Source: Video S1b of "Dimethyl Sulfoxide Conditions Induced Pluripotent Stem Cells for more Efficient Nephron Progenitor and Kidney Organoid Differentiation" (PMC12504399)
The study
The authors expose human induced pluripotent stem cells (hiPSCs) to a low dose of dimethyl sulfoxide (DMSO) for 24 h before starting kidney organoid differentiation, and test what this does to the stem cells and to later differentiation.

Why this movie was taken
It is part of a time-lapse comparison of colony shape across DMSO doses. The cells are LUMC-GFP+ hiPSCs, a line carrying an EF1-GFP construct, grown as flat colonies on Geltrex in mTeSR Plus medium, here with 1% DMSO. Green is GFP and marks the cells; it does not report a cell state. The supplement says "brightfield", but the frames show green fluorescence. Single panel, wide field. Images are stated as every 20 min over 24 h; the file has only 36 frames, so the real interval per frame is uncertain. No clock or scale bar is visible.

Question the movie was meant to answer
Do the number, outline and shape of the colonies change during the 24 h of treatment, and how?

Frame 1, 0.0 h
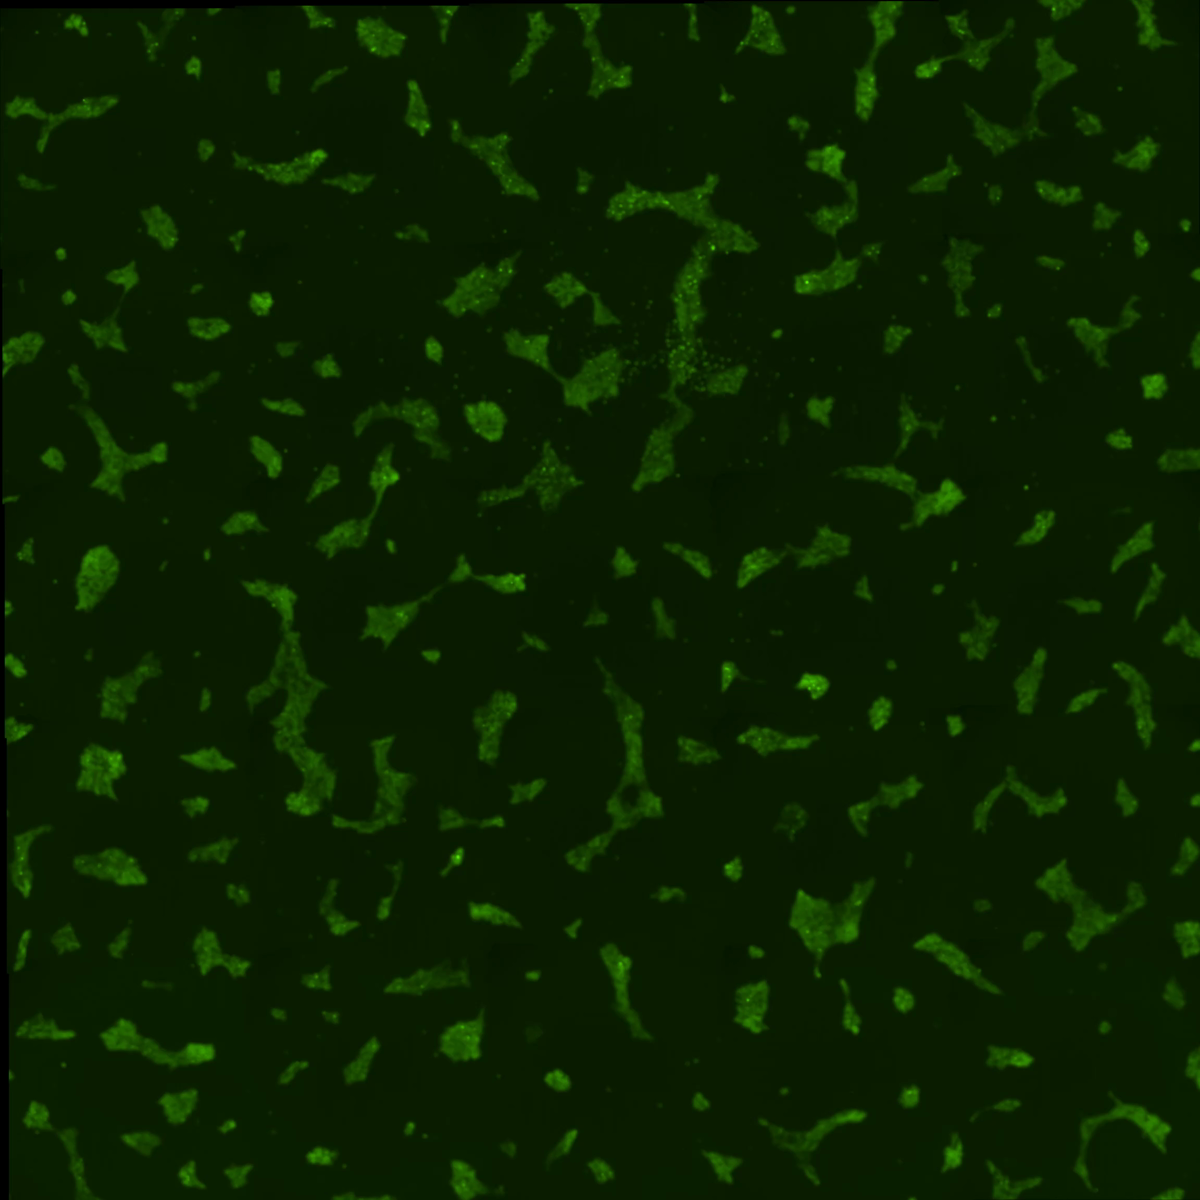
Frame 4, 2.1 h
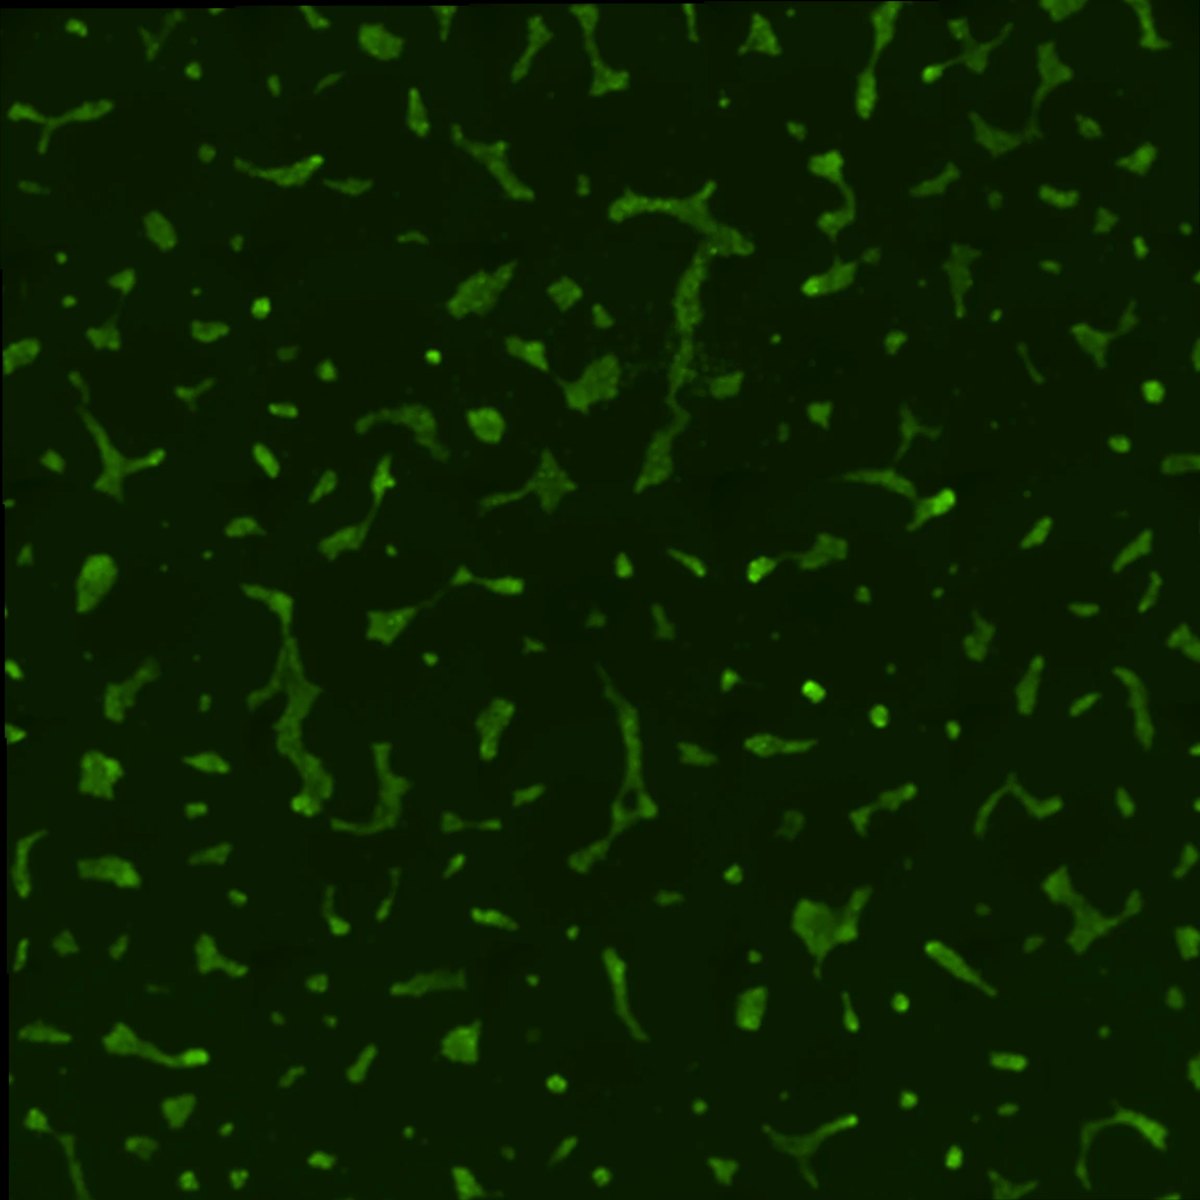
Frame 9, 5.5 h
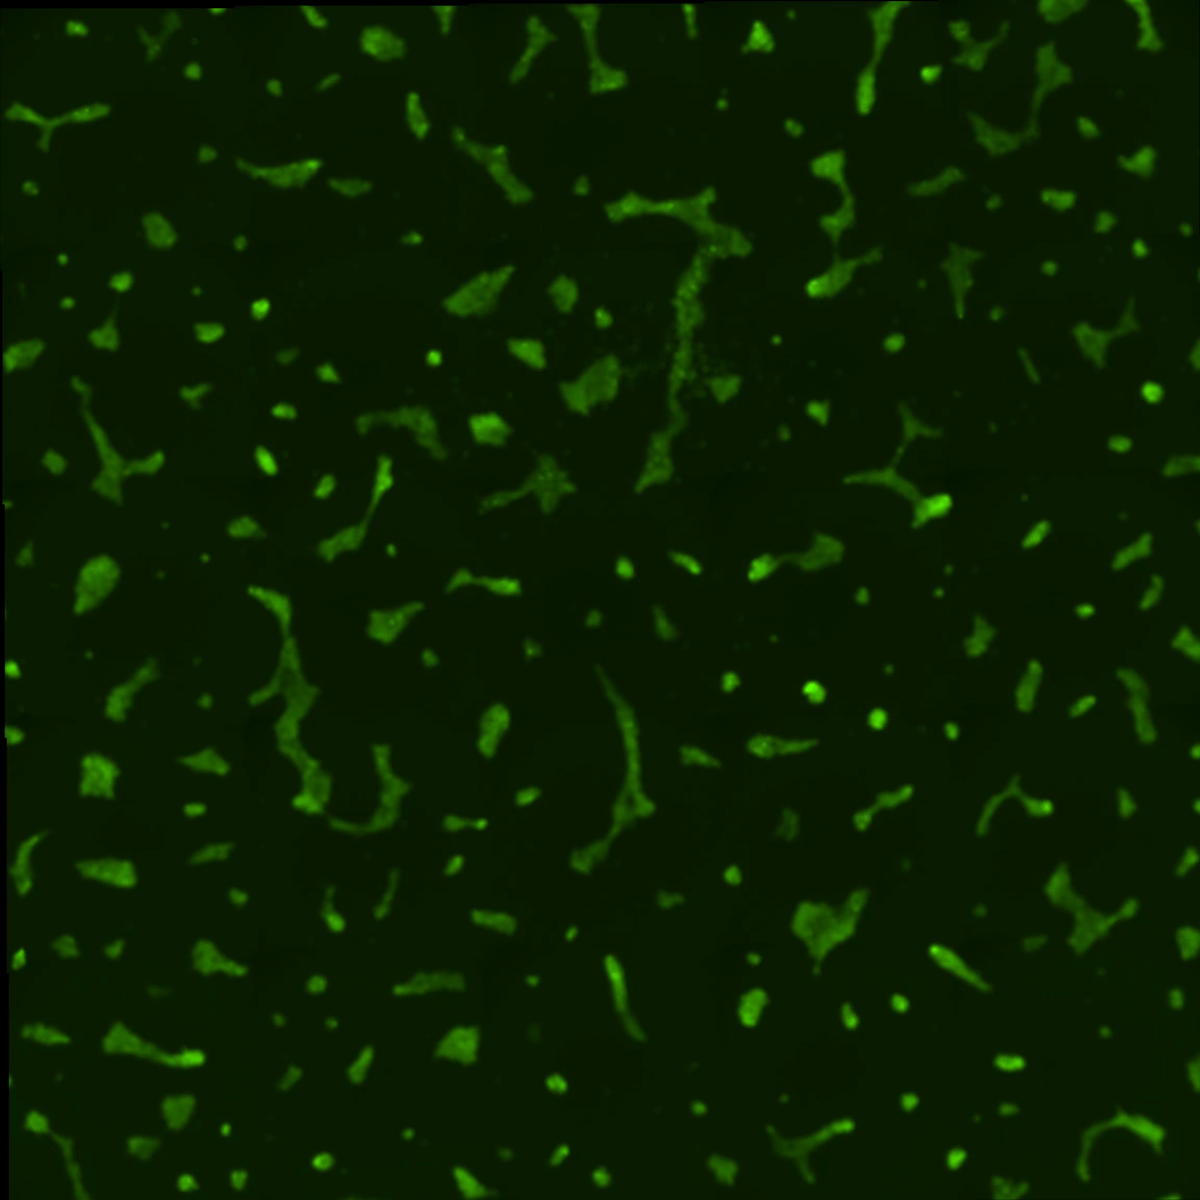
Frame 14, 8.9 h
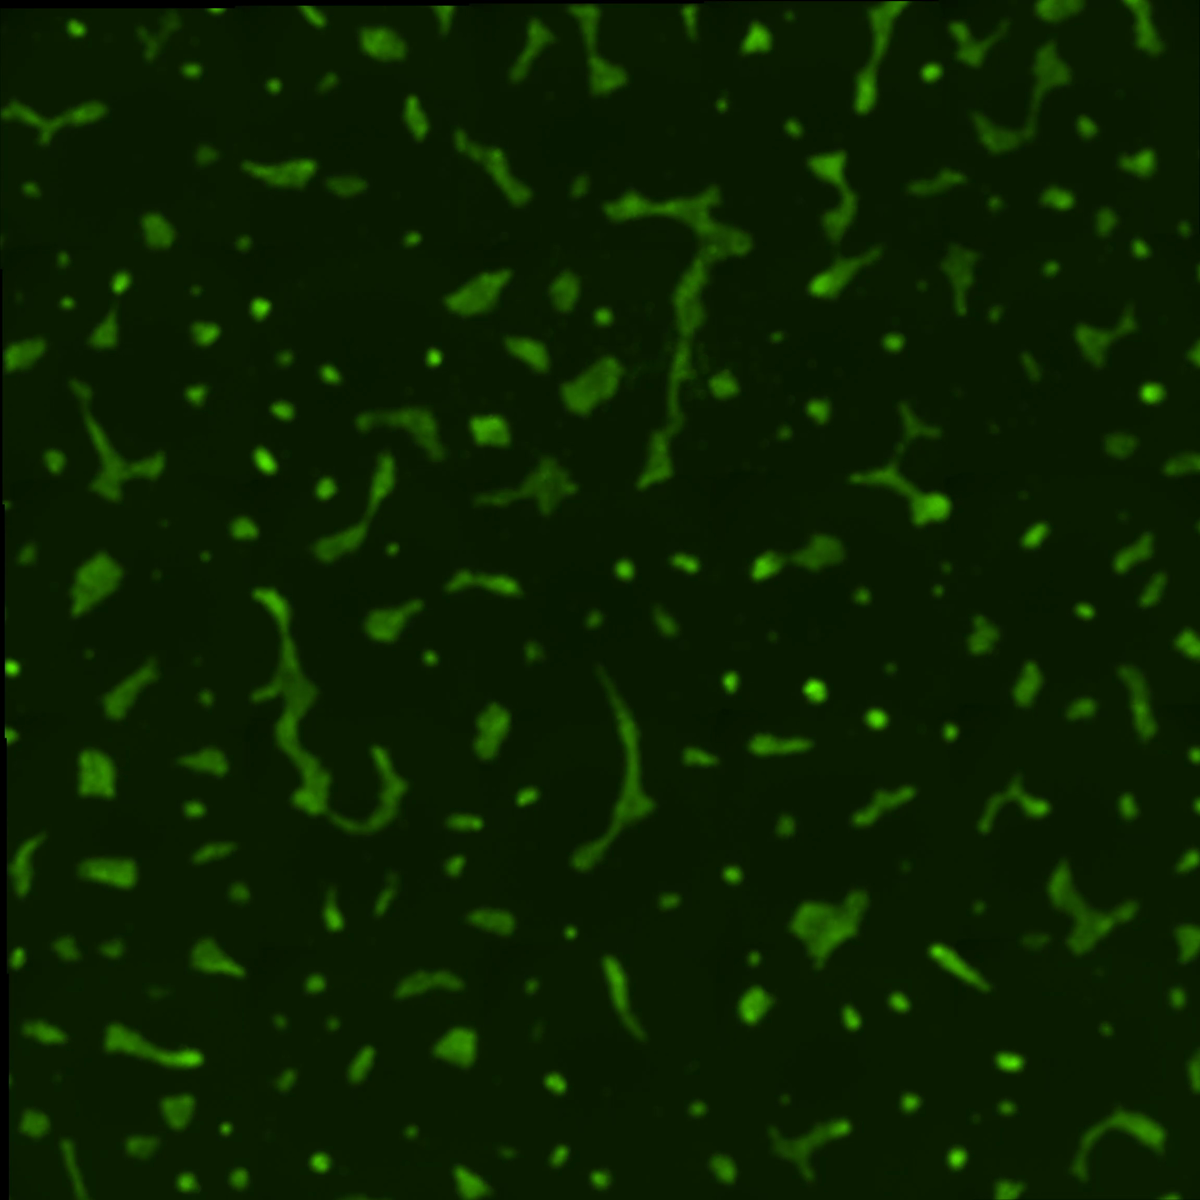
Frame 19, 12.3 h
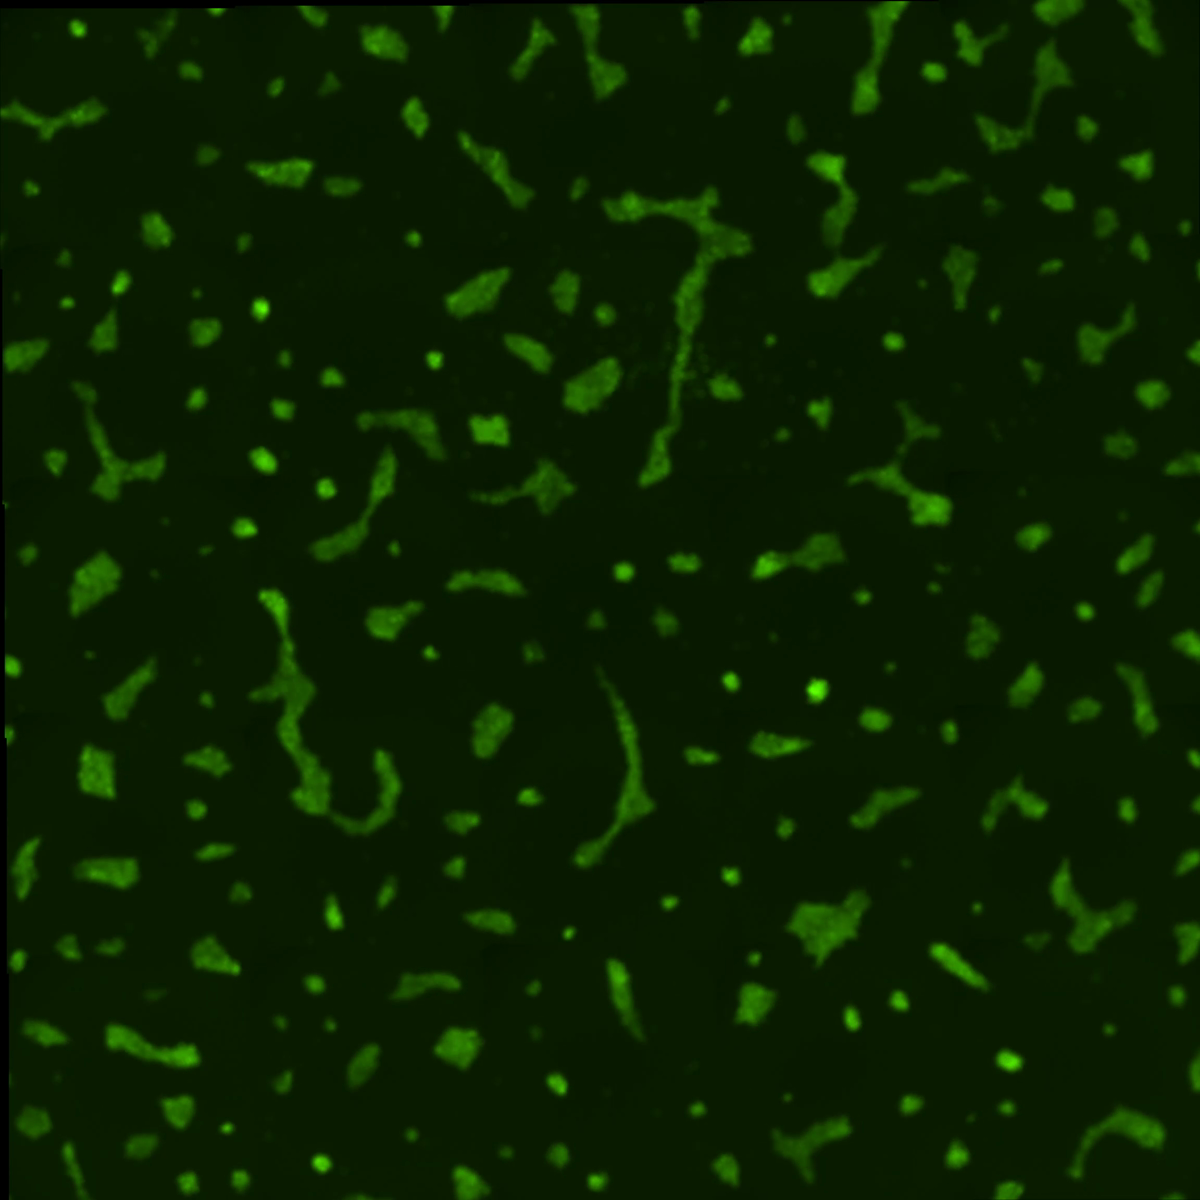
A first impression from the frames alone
A nearby island makes the same compact-then-flat round trip several hours out of phase. Frames: this island is broad, angular and dim through about 5.5–6 h, while most small islands are already rounded. It then draws in and brightens from about 8–11 h, is smallest and brightest near 16.5–17.8 h, and flattens by about 22 h. The island just above it is bright by about 2.7 h and flat by about 14–15 h. The earlier notes only say the late island 'stays compact', which misses that it contracted while its neighbours were re-spreading. Inference: contraction may not be only a synchronous response to solvent addition. Each island may go through its own transient compact state, with variable onset, that DMSO makes more likely or longer. Loss of a local anchor or cell-cycle timing are alternatives.

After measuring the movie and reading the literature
A few stem-cell islands contract late in DMSO
In one recording with 1% DMSO, 56 of the 63 small stem-cell islands that bunched up and then spread again started early, while 7 stayed flat at first and bunched up hours later, for a reason the movie does not show.

The island that the first reader picked out does contract late. In one field of human stem cells in 1% DMSO it stays broad and dim with a pointed tail through frame 13, loses the tail by frame 14, about doubles in brightness, stays compact to about frame 28 and has spread again by the end. Two neighbours contracted by frames 6-7 and were re-spreading near frame 22. Integrated GFP changes smoothly and the event is local, so focus, merging and shedding do not explain it.

The wider reading, that each island keeps its own clock, is mostly not borne out. Of 93 isolated islands at 1%, 63 made a round trip; 56 began early and 7 late. In the 2% field 95 of 102 made the trip and none began late; in the untreated field none of 59 made it. The numbers depend on method: half-peak area finds 6 late of 81 and 5 round trips in the control, leaving out the sharp first frame gives 8 late of 28, and only 3-4 late cases survive strict cutoffs. A looser count of any 12% drop finds later shrinkage in all three fields. No late onset among complete round trips at 2% was stable, but there is one field per dose.

The cause is unknown. I first favoured release of an attached tail. It fits the target, but across the seven late islands area loss was no more one-sided than in early ones (p = 0.68), and a vanishing tail or corner is visible in at most three. Late islands were dimmer per area at the start, an uncorrected result from seven. Adhesion, force and cell cycle were not imaged. ROCK inhibitor was removed about a day before DMSO, so its withdrawal is an unlikely trigger.

The time scale also needs correction. Perimeter minima at frames 15 and 19 match the paper's curves at 20 min per frame, and the published 24 h control is further grown than the last frame, so the file probably spans about 12 h.

The paper plots average transient rounding in Fig. 2c-e without single-island timing. Fig. S5 could not be opened. Earlier video of embryonic stem-cell colonies described contraction for about 8 h followed by expansion. What remains new is modest: 7 late responders of 63 at 1%, none of 95 at 2%. Replicate fields at several doses, with an adhesion or myosin reporter, would test it.

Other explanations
These compete for the reason behind the late minority or replace the main account.

1. Loss of a local anchor. For: the target's tail is gone by frame 14, as it brightens and rounds; the paper reports fewer edge protrusions (Fig. 3). Against: the group test in a check (above). As a cause in the target about 35%; as a general cause about 15%. This is a sub-case of the best explanation.

2. Each island has its own independently timed compact episode (the first reader's idea). For: recovery in early islands varies widely (about 6-20 h nominal), and nearest neighbours share no timing (3-neighbour r = -0.10, p = 0.56 for minimum; -0.20, p = 0.74 for recovery). Against: 56 of 63 start early, none late at 2%, none in 59 control islands, and six of seven late onsets cluster in frames 11-15. About 15%.

3. A second field-wide disturbance near frames 11-15. For: that cluster of six. Against: most islands do not contract then; no step in field mean or drift. About 10%.

4. Cell-cycle timing. Integrated GFP growth is the same in early and late islands (1.45 and 1.46), which gives no support; no marker, so not excluded. About 5%.

5. Late class largely made by threshold and image softening. Only 3-4 cases are strong; this may explain the weak ones, not the target. About 8%.

6. Focus, codec, merging or shedding for the target: does not fit. About 2%.

ROCK inhibitor: Methods and Fig. 1a place Y-27632 at seeding, with a medium change the next day and DMSO on the third day, so fresh withdrawal is an unlikely trigger.

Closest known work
NEAREST: PMC4743914 (opened). hESC colonies in video: all groups contracted for about 8 h, then healthy ones expanded, with brightness rising during contraction; attributed to transfer to the microscope. Same: transient contraction and recovery, so the round trip is known. Differs: cigarette smoke, not DMSO; no staggered onset reported in the passages read. Here the untreated field shows 0 of 59 round trips, though its mean perimeter dips by 8% at frame 5, so handling may contribute a little.

SOURCE: PMC12504399 (opened). Field-average transient rounding plotted; no single-island timing in the passages read.

PMC6262870 (opened): integrin beta-1 blocking abolishes hES adhesion, partly rescued by Y-27632; bears on adhesion and contractility only.

Not opened, search openings only: PMC4585749, PMC5036041, PMC2500174, PMC10008632.

LEFT AS NEW: a minority (7 of 63) with late onset in one 1% field, and none late among 95 in one 2% field.

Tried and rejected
Anchor loss as the general cause of late onset: tested on 7 late and 50 early islands, came out against. Fixed-threshold area gave 39 round trips and only 3 late cases; it is biased by softening and growth, so effective area and half-peak area were used. Half-peak area gave 81 round trips with 6 late and 5 control round trips, one of them with onset at 4-6 h nominal, so the zero in control depends on the measure. Two of the seven late islands by effective area are early by half-peak area (213,852 and 975,908).

A count of 12% drops at any time finds later drops in all three movies (4 of 59 control, 22 of 93 at 1%, 18 of 102 at 2%). It does not require a full round trip from a spread state, but it means late shrinkage as such is not special to 1%. Timing of peak mean GFP clusters on compression frames and was dropped. Spatial coupling of timing: none. Island size as cause of late onset: not supported (p = 0.27). Brightfield movies: dispersed cells and stitch seams; not tracked.

